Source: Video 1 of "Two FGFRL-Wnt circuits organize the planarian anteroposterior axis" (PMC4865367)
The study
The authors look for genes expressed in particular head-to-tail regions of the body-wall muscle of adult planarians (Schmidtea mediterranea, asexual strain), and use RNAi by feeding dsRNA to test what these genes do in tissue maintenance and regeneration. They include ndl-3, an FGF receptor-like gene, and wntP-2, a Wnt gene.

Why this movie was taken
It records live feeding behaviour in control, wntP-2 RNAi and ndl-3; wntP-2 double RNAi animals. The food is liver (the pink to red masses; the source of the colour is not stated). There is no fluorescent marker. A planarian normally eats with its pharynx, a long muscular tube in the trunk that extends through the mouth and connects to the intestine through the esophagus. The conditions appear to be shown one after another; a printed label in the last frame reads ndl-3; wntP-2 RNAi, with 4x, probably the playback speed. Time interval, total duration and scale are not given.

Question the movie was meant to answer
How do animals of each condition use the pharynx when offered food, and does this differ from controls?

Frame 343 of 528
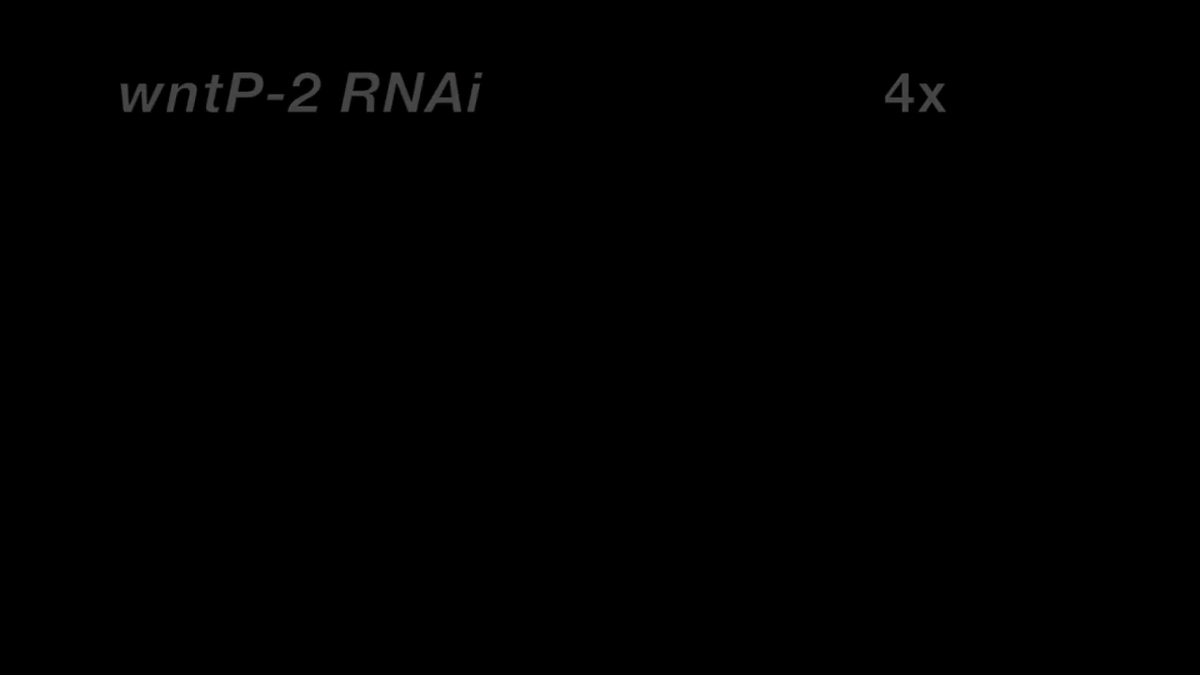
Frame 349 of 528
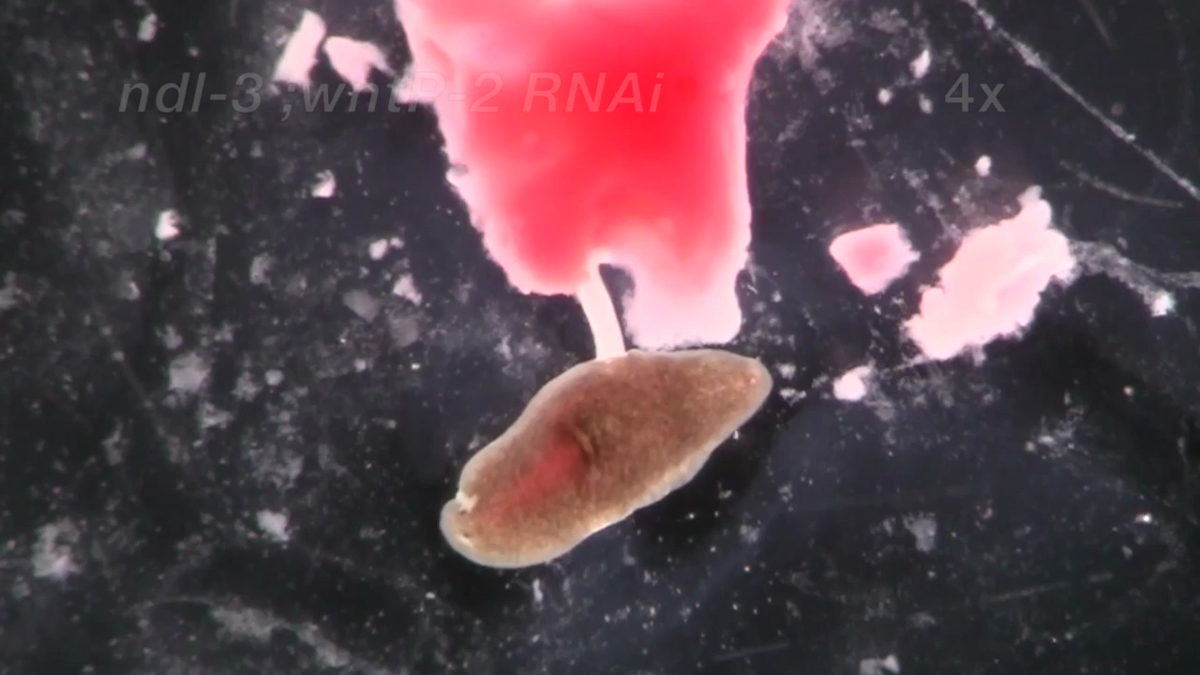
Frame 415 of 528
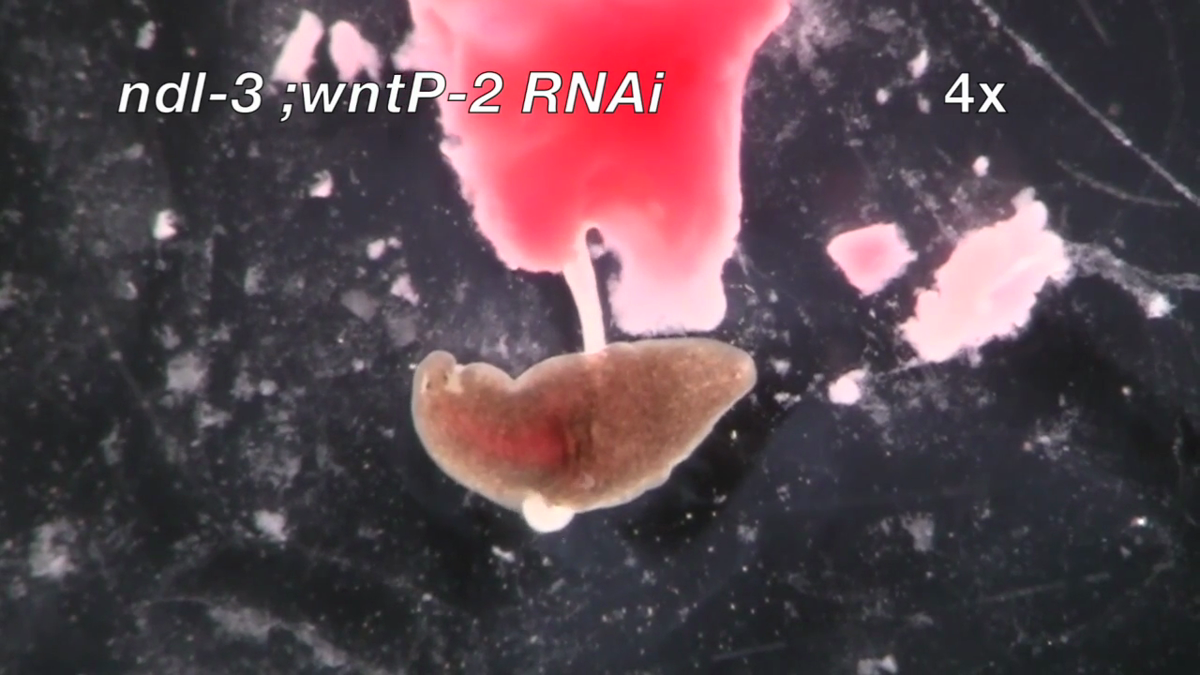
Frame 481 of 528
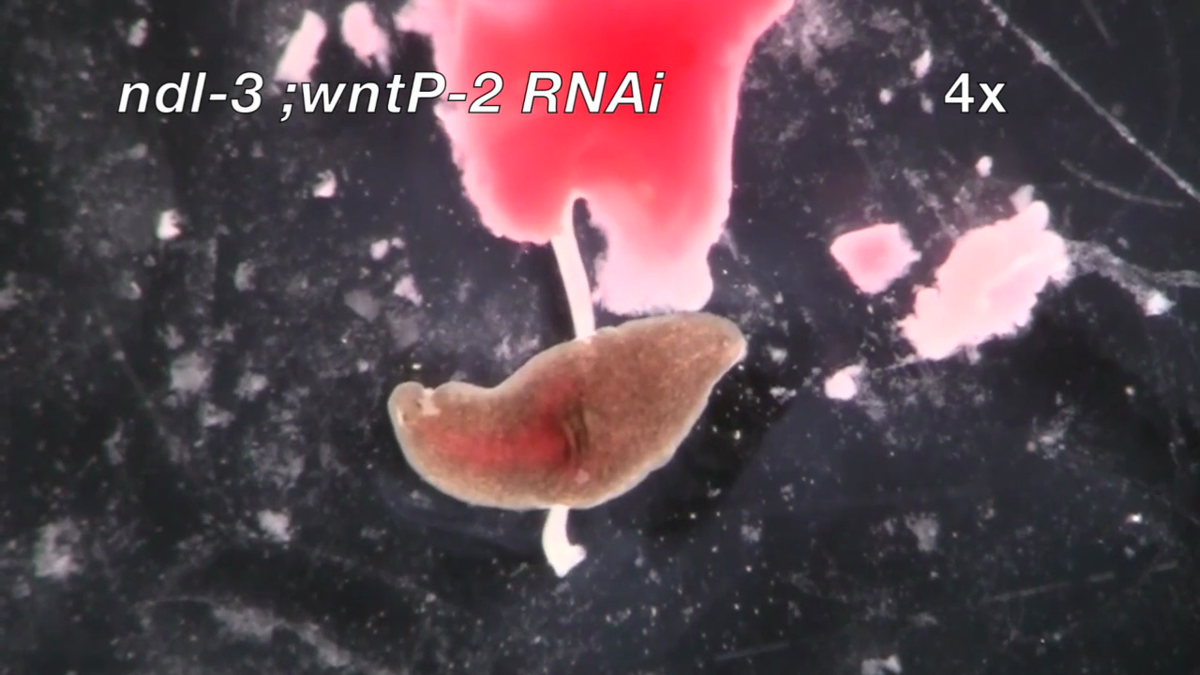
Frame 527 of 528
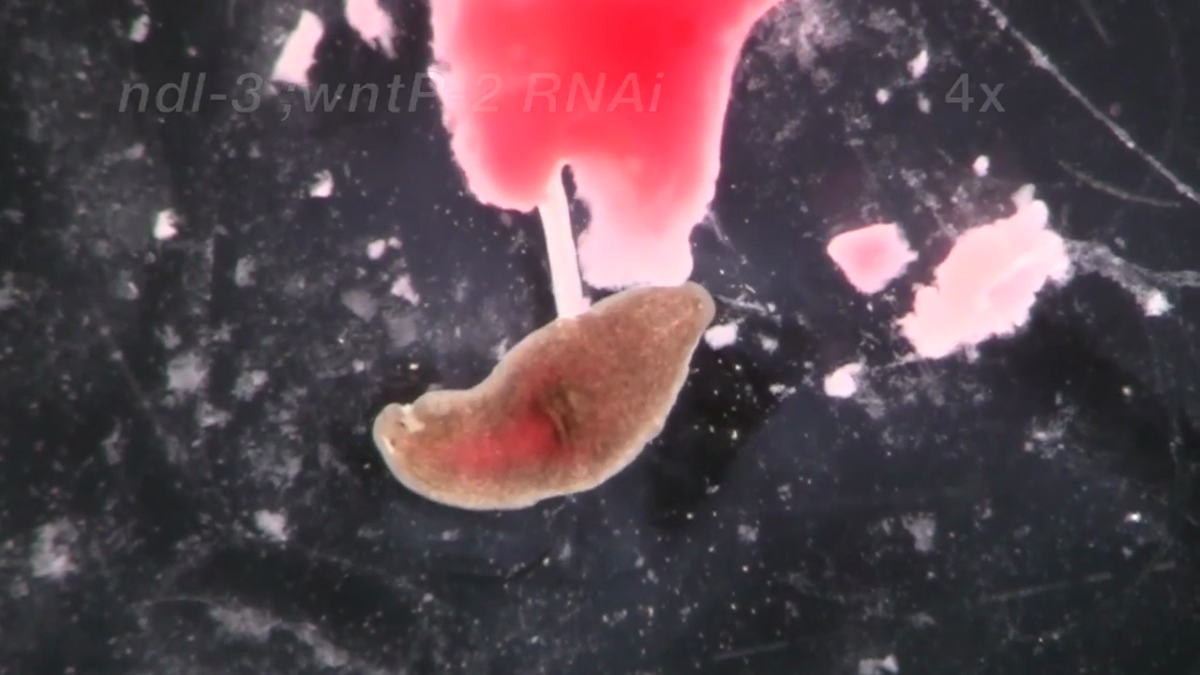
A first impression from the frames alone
Two pharynges in one worm do different things at once: one feeds while the other searches open water and withdraws. Seen: one tube stays inserted in liver at the right flank. A second comes out of the left flank, flares, curls to a knob, re-extends, sweeps, hooks its tip and retracts without touching food. The control exposed one tube. Known: the planarian pharynx contains its own muscle and neurons, and loss of trunk patterning can add pharynges. Inference: each tube runs its own motor programme from local sensing, and a meal already under way through one tube does not stop the other from searching.

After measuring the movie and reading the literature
Two feeding tubes in one worm act separately
In one flatworm that grew an extra feeding tube, one tube keeps swallowing liver while the other pokes around in open water and pulls back, but the authors already describe this as independent food searching and print stills that appear to come from the same recording.

First, what is not shown: whether the two tubes are controlled independently. The one coupling test possible here is inconclusive. Over frames 370-514, tube 2 length correlates weakly at zero lag with tube 1 width (-0.37, p 0.06) and pinkness (+0.33, p 0.12). Shared drive or body movement could cause that. Local sensing and separate motor programmes need experiments that cannot be run on this file.

What is seen is clear. A planarian eats with one muscular tube, the pharynx. In 1 of 1 worm treated with RNAi against ndl-3 and wntP-2, two are visible. One is measurable in 178 of 178 frames and sits in liver in every frame viewed; pink material passes down it twice, at about 393-405 and 453-463. The second appears at the opposite flank at frame 362, curls headward into a knob by about 415-421, re-extends while swinging about 110 degrees toward the tail, is longest at 514 and gone by 524. It flares and hooks its tip and never reaches liver. Extension takes about 90 frames, withdrawal about 10. There are no cuts.

Context is thin. The control shows one tube. The wntP-2 worm has two tubes, both on liver pieces, so it does not repeat the mixed state. There is no other movie.

The best explanation is a true ectopic pharynx. A branched tube or mucus does not fit: Figure 3D shows two tubes leaving the same flank separately, and fixed worms of this genotype have extra pharynges, mouths and esophagi. One correction to the reader: the appearance at 362 is probably the tube sliding into view, since the second still in Figure 3D already has it out and looped by the body.

The observation is not new. The authors write that animals 'simultaneously projected both pharynges and each pharynx displayed independent food searching behavior, such as on opposite sides of the animal', citing this movie and Figure 3D. A companion paper, PMC4865369, reports feeding through both pharynges in ptk7; wntP-2 RNAi worms. What is left is timing, and the explicit point that a meal in one tube goes on while the other searches, in one worm. I score it low: real, clear and already in the source paper.

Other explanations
(1) Single branched pharynx, or one tube passing under the body: about 2%. For: exits at a similar trunk level, bases hidden. Against: Figure 3D shows both tubes side by side on one flank with separate exits; separate pharynges and esophagi stained in this genotype. (2) Mucus or food strand: under 1%. Against: flare, curl, about 10-frame retraction with a nearly still body. (3) Tube 2 sliding in and out of view beneath the body: about 70% for the emergence at 362, since the second still of Figure 3D has the tube out and looped by the body; about 25% for the end, where the tube shortens and blunts as a real retraction would. (4) Shared central drive with different contact: not excluded; the weak zero-lag correlation is mildly for it, but body motion explains it equally. (5) Splice or playback artefact: excluded.

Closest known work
Nearest: PMC4865367 (source, opened): same worm, same statement. Left as new: only the timing and the explicit point that swallowing in one tube goes on while the other searches. PMC4865369 (Lander and Petersen 2016, opened): ptk7; wntP-2 RNAi worms feed on liver through original and ectopic pharynges (their Video 1); different gene pair, and the passages read do not describe one tube feeding while another searches. PMC3985184 (opened): pharynx removal and regrowth with feeding as readout; nothing found there on independent control. From memory only, not retrieved: detached planarian pharynges that move and swallow, and naturally many-pharynxed planarians such as Phagocata (searches 12, 14, 18, 19, 21 did not return them).

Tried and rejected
Against my reading: (a) the coupling test gave weak zero-lag correlations (-0.37, p 0.06; +0.33, p 0.12), so independence is not shown; it has few independent events and no correction for body motion. (b) Tube 1 width peaks do not all match pink peaks, so only 2 swallows are counted. (c) The wntP-2 worm does not show the feed-while-searching mix. Rejected: the first segmentation, which included the pale body rim and gave unstable angles and a -0.69 correlation driven by the body drifting toward the liver; replaced by a check, which gives zero before 362 and after the retraction. Checked for duplicates and cuts: none.

